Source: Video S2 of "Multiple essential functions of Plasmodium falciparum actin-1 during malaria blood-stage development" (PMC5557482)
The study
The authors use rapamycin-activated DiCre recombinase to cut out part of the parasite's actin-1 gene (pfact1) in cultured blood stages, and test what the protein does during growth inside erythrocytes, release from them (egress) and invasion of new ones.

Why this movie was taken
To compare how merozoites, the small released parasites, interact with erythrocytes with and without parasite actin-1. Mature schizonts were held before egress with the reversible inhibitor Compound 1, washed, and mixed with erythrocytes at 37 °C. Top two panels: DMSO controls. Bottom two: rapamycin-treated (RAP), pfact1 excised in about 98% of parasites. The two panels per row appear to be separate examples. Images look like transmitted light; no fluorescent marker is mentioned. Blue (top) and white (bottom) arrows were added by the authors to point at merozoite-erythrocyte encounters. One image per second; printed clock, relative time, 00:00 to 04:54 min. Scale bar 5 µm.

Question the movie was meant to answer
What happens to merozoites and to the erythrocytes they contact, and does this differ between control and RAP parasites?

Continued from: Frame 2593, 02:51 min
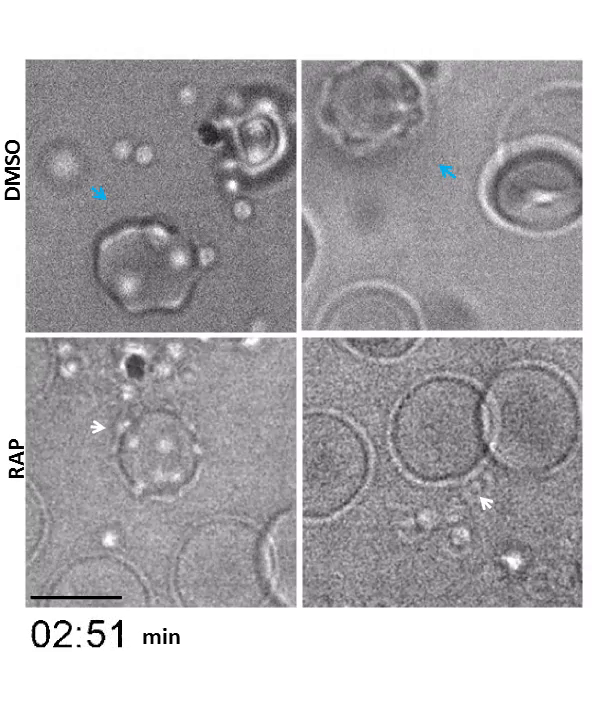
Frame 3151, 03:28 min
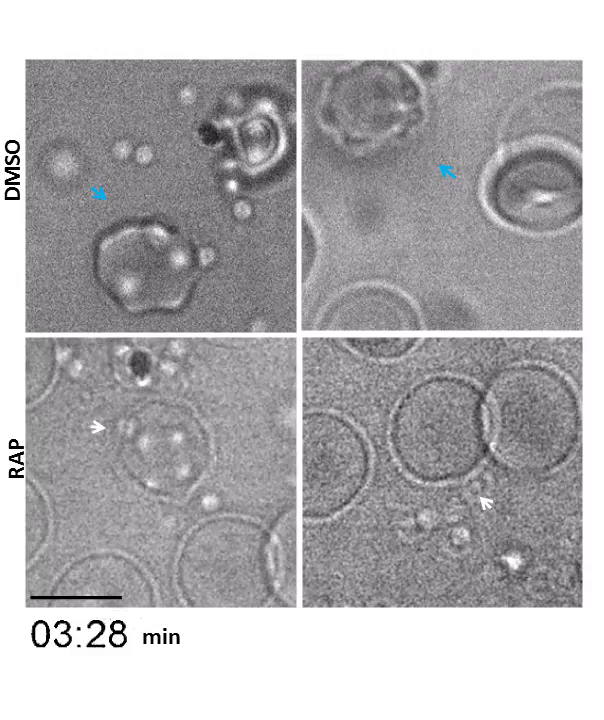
The crenated RAP erythrocyte is probably starting to recover. From about 03:09 to 03:21 it broadens by roughly a tenth to a fifth, its upper rim smooths and the scallops flatten, while points remain at its lower pole. Regained ions and water, together with spectrin-skeleton elasticity, could drive this, although a focus shift exaggerates the roundness at 03:28. It remains smaller than its neighbours, so recovery is incomplete.

The arrowed merozoite stays at the rim, at times appearing just inside it; the widening cell probably overlaps it, and no notch or pinching supports entry. The four interior spots persist as the scallops begin to fade. Adherent or overlying parasites would do this too, but the spots first appeared together with the crenation, so spicules remain the better explanation.

Free merozoites still overlie or touch the two round neighbours between 03:03 and 03:15, then appear in the space between cells by 03:21. Neither neighbour dents or crenates, again fitting unproductive, reversible contact. The other three panels remain frozen.

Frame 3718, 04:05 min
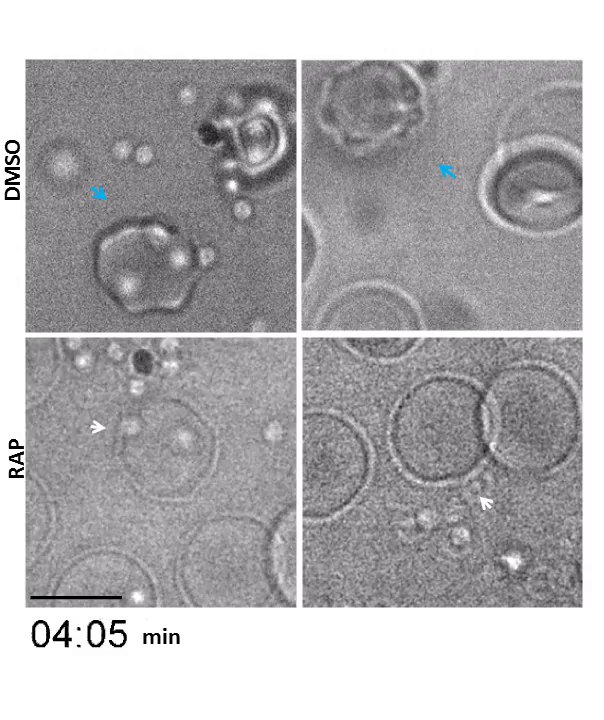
The RAP erythrocyte has now largely reversed its crenation, after about three minutes. The flattened scallops and lower-pole points smooth away between 03:46 and 03:59, and by 04:05 the cell is round and nearly as wide as its neighbours. The spectrin skeleton has probably re-established its shape as the membrane or ion and water disturbance eased. In other work invaded erythrocytes stay crenated for 5–10 minutes, whereas those whose tight junction is blocked can fail to recover within 30 (PMC4344246), so this is a comparatively mild or brief disturbance.

Three of the four interior spots disappear with the scallops, although all four were visible in similarly soft focus at 03:40, which confirms that they were mostly spicules. The one that remains could be a last spicule or a merozoite lying over the cell.

The arrowed merozoite outlasts this recovery, staying at or slightly overlapping the rim without visible progress inward. Recovery thus does not require it to detach, consistent with stable adhesion but blocked entry without actin-1. Free merozoites still touch or overlie host and neighbours briefly, leaving no dents. The other three panels remain frozen.

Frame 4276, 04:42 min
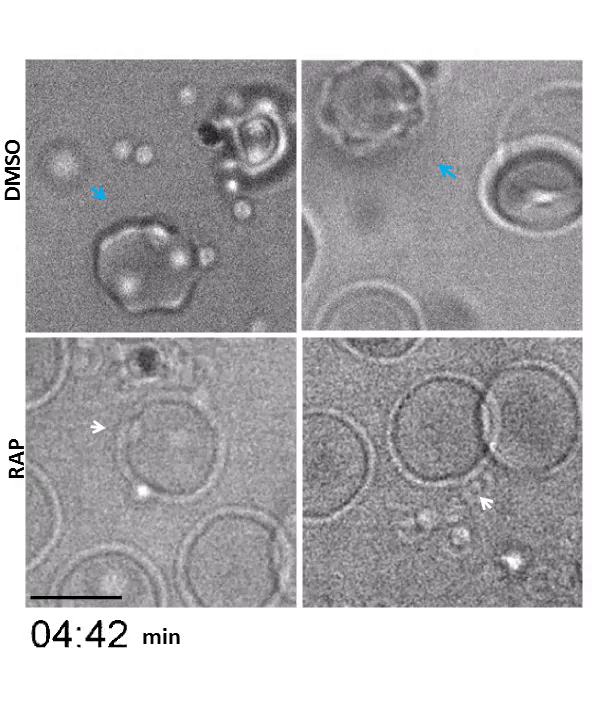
The first RAP erythrocyte holds its recovered shape, so the crenation was a temporary response rather than progressive damage. It stays round and smooth from 04:11 to 04:42, nearly as wide as its neighbours, and no scallops return. Its membrane skeleton and volume have probably re-equilibrated.

The arrowed merozoite is seen faintly at the same rim site through 04:36 and is barely resolved at 04:42, so continued attachment is likely, though its final state is uncertain. It has not visibly entered. The remaining interior spot keeps its place on the now smooth cell, which makes a leftover spicule less likely and an overlying merozoite more so; focus is too soft to exclude an internal parasite.

Free merozoites still sample without committing. One touches the host's far rim at 04:24 and is off by 04:29. Another lies along the lower neighbour's rim at 04:29–04:36, and probably the same parasite reaches this host's lower rim by 04:42. None dents a cell, consistent with adhesion that lacks actin-powered entry. The other panels remain frozen, so they offer no control for this recovery.

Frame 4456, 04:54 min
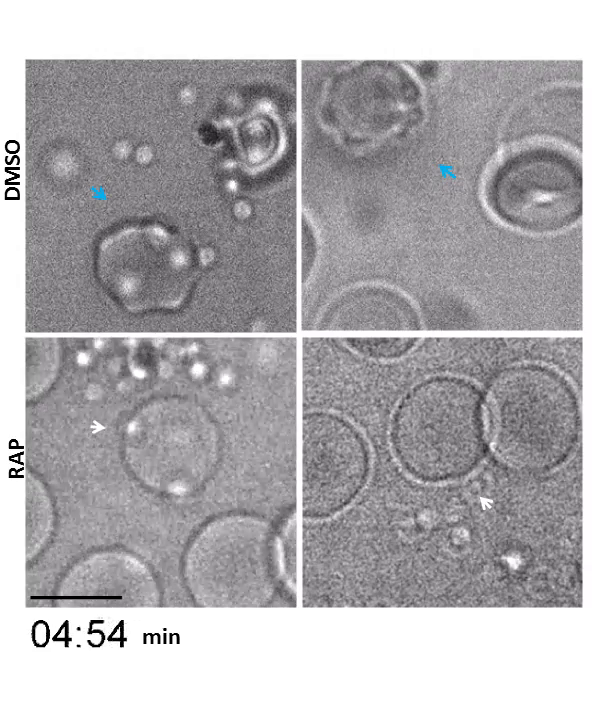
The first RAP host still carries its arrowed merozoite at the end, nearly five minutes in, while a second parasite roams its edge. Sharper focus on the parasites from 04:48 shows the arrowed one bright at its old site through 04:54, which resolves my doubt about its final state: it very probably never detached. It now lies just within the outline, but without a notch, pinching or inward progress; overlying the rim is likelier than entry, although internalisation is not strictly excluded.

The roaming merozoite slides along the lower rim by 04:44. One, possibly the same, appears below the arrowed parasite by 04:48 and reaches the lower rim again by 04:54. Weak adhesion plus drift could explain this. The host stays round.

Most of the brood never leaves: some seven to eleven merozoites still sit within about 3 µm of the pigment, as they did near the start, while the first control's residual body was bare within about five seconds. Without actin-1, merozoites probably separate poorly from the residual body, so fewer are free to invade.

Together, the RAP examples suggest that merozoites without actin-1 can attach and probably provoke reversible crenation, but do not visibly enter. Both controls show strong deformation and probable entry within seconds, followed by crenation, but their recordings stop too early for a full-length comparison.

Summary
Malaria merozoites must attach to an erythrocyte, secrete from their apical organelles and then, in other work, drive themselves in with an actin-myosin motor. In the first control, a merozoite sits in a deep host notch at 00:00–00:02. The notch closes by 00:03, the cell recoils by about 00:05, turns angular by 00:10 and is crenated by 00:14. In the second control, a merozoite settles at a rim by 00:25 and dents it by about 00:40. The rim pinches round it from 00:43, a rounded body lies within the outline by 00:48, and the host is crenated by 00:57.

RAP merozoites also reach host cells, but many contacts are brief. In the first RAP example, one merozoite stays at its arrowed site from at least 00:27 to 04:54. Its host crenates from about 00:37, narrows by about a fifth, widens again from about 03:09 and is round by 04:05. In the second, a merozoite persists beneath round cells until that recording ends at 02:23. No RAP host develops a deep local notch, and no RAP merozoite visibly enters. Most of the first RAP brood stays around its pigment throughout, whereas the first control's residual body is bare within about five seconds.

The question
Partly. Control merozoites deform hosts strongly (00:00, 00:43–00:48), and one in each example probably enters within seconds, although no internal parasite is unambiguously resolved. RAP merozoites appear to attach, and one host crenates (00:48, 02:51) then recovers (04:54), but none visibly penetrates. This fits actin-1 being dispensable for attachment and probably for provoking crenation, but needed for entry and strong deformation, as cytochalasin D treatment shows in other work (PMC4344246). Crenation occurs in both conditions, so it does not report entry. Only two examples per condition, focus drift and control recordings that stop at 00:17 and about 01:01 prevent rates or recoveries from being compared.

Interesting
1. The RAP host's crenation reverses while the arrowed merozoite very probably remains attached. The trigger may be a transient pulse, such as rhoptry secretion or ion flux, rather than continued contact. Another merozoite left the far rim just as the cell turned angular, so the arrowed one need not be the trigger. I am fairly confident of the reversal but unsure of the cause. Calcium or potassium imaging in the host, with a rhoptry-secretion marker, would test this.

2. In the second RAP example, a contact lasting around two minutes leaves the host round. That merozoite may be wrongly oriented, non-secreting or only loosely tethered. Confidence is moderate, because focus hides the gap. Labelling the apex and junction protein RON4, and pulling with optical tweezers, would separate these.

3. RAP merozoites stay bunched around pigment or in short chains. In other work actin filaments surround the food vacuole at the daughters' basal ends (PMC6688858), so incomplete separation may reduce how many are free to invade. Confidence is moderate, with one clear brood. Counting detached merozoites per schizont and labelling their membranes would test it.

